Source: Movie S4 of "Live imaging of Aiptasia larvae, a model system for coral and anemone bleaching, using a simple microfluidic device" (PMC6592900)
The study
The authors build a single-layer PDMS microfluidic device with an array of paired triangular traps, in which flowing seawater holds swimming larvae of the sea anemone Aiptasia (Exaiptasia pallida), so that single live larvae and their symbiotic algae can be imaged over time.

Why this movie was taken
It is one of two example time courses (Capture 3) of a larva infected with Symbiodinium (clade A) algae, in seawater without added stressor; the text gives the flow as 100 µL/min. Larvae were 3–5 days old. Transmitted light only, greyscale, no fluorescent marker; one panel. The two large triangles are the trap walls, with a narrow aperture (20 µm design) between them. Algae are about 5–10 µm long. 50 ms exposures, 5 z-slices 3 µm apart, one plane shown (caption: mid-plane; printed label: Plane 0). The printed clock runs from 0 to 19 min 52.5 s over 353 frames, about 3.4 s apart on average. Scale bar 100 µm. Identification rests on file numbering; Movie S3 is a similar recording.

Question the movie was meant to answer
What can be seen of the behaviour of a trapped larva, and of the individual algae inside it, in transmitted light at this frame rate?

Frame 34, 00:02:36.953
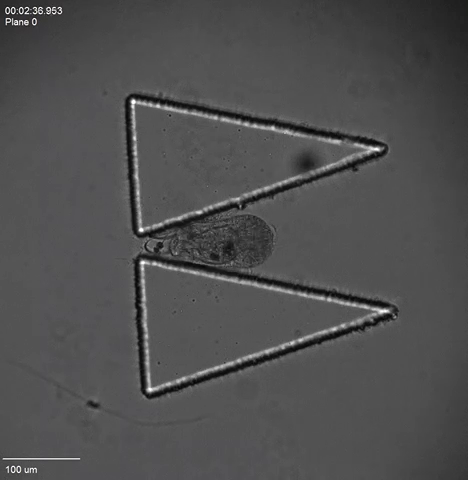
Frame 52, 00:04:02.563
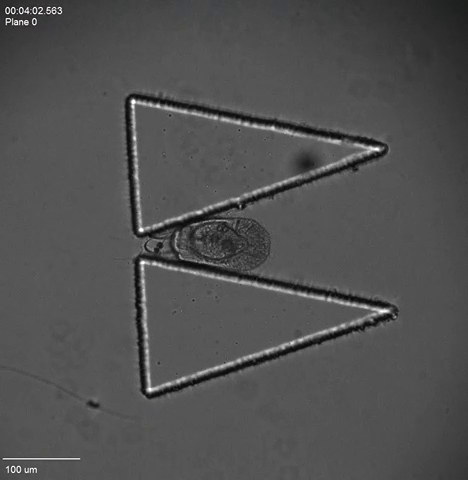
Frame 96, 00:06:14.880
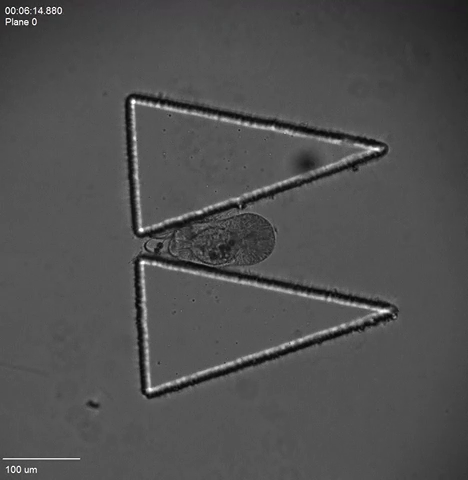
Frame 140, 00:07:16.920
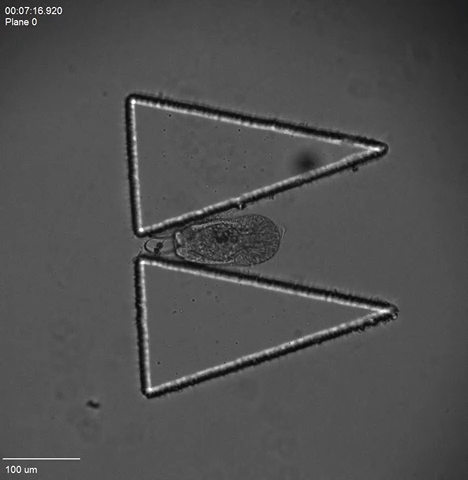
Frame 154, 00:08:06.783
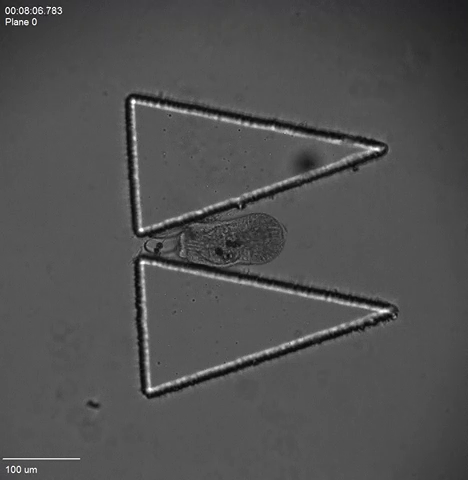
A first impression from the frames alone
The larva switches from partial turns that always reverse to steady one-way spinning, possibly on release from a torsional tether. Seen: before about 10:10 every excursion is undone. The algal views return in reverse order near 2:45, 5:00-5:58, 7:35 and 8:30, and no full turn is completed. From about frame 180 the larva spins one way without reversing to the end. The notes relate the switch to length and waist. Another explanation fits the incomplete turns: the mouth end was mechanically coupled, by mucus to the body in the aperture or by wall friction, so ciliary torque wound the body up and elastic recoil turned it back. Steady spinning would then begin when the coupling slipped or broke. Inference: this would make rocking a trap artefact and steady spinning the true ciliary output. A genuine change in ciliary beating, or a change of swimming mode tied to elongation, remains possible.

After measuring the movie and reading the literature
Trapped anemone larva rocks, then spins one way
In one movie, a trapped sea anemone larva turned back and forth during roughly its first ten minutes and then spun steadily in one direction to the end; the cause, whether its own cilia, wall contact or a tether, cannot be told from this recording.

What could not be tested comes first: cilia are not resolved, no strand was probed and free larvae cannot be read at this scale. The cause is open.

What is seen is real in 1 of 2 larvae that could be followed. Algae in the tissue serve as marks. A kymograph, a comparison of every frame with every other and a rotation tracker agree that before about 600 s the views return in reverse order, with 8 tracked turning points. From about 610 s the tracker takes no backward step in 174 frames, about 15 turns at 36-41 s each, at the same rate in slow and fast sampling. Patch flow supports the reversals but is weak during the spin, and the mirror score also has smaller peaks there.

The first reader's statement that no full turn was completed does not hold as written. Between about 238 and 314 s the larva makes about one turn (0.94 tracked) in the reverse direction without undoing it. Two pauses were also missed.

The evidence on a tether is divided. Against it, two reverse legs of unequal size have nearly the same mean speed (-0.0129 and -0.0126 turn/s), one upper limit is well below the others, and the lines in the aperture show no break across the switch. For it, the two deepest lower limits nearly agree (-15.90 and -15.81), the larva pauses near that limit, and the first reverse leg slows at its end. Two legs are too few, and the far-side phase too poor, to decide. A soft tether could also allow a full reverse turn.

Wall contact is another candidate. At 577-606 s the larva slid outward by some 6-10 µm and its free end began to swing. It then slid partly back and kept spinning, which speaks against friction as the whole account.

I lean towards a change in the larva's own rotation state as it lengthens (about 45%), over friction (25%) and a tether (20%). In S3 the larva spins first and nearly stops later, when shorter; the switch does not repeat there, and S3's direction after 610 s is unresolved.

The source paper already says that changes in direction and speed can be seen. Its Figure 5, credited to S3, appears to show this S4 larva. In Acropora, shortening and ciliary arrest go together on dimming. What remains new is the timing and shape of one larva's switch.

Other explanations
Torsional tether that winds, recoils and then gives way: about 20%. For: the agreeing lower limits and end-of-leg slowing above, a pause near the lower limit (319-350 s), and debris and fine lines in the aperture in front of the mouth. Against: similar mean return speed for unequal windings (n=2 legs), the early low-angle reversals at 190 s (-14.89), the low upper limit at 433 s, and no visible break in the lines between 577 and 639 s. A reverse turn of about one revolution does not by itself exclude a soft tether.
Wall or mouth-rim friction easing as the larva backs out: about 25%. For: at 577-606 s it slides outward (posterior 288-289 to 295-298 px, oral about 179-181 to 185-186 px, some 6-10 µm), and the posterior starts to swing at about 585-600 s. Against: friction alone does not drive reverse turning; it slides partly back by 620-660 s and keeps spinning; in S3 turning stops without a clear shift of the oral edge.
Other, including flow change (cannot be measured) and aliasing of the reverse legs: about 10%.

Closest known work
PMC6592900 (source, passages and Figure 5 opened): nearest; same movie, already states that direction and speed change. Left as new: only the timing, the angle trace and the single switch to one-way spin.
PMC13245902 (Acropora millepora, keyword passages opened): on dimming, larvae shorten, partly arrest cilia and spin on the spot, and later elongate and swim. Same: length and ciliary movement change together. Differs: light step, species, no rocking-to-spin switch in the passages read.
PMC13499137 (Nematostella; opened by keyword search only, no match for rotation, spin, reversal or trap).
Searches in checks returned no closer paper; they cover open titles and abstracts only.

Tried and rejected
S3 mirror scoring peaks throughout the known one-way stretch, so it cannot show reversals there. S3 template tracking suggests rocking at 600-740 s where the recurrence plot shows parallel stripes. S3 patch flow is small, slightly negative at 564-744 s (-0.08 to -0.10), and does not settle direction; no S3 reversal is claimed or excluded. Oral-edge detection sometimes jumps to x about 164-170; those values were not used. Phase before 150 s discarded. An earlier draft called the tether 'not supported'; the near-equal lower limits and end-of-leg slowing made me change this to 'cannot tell'.

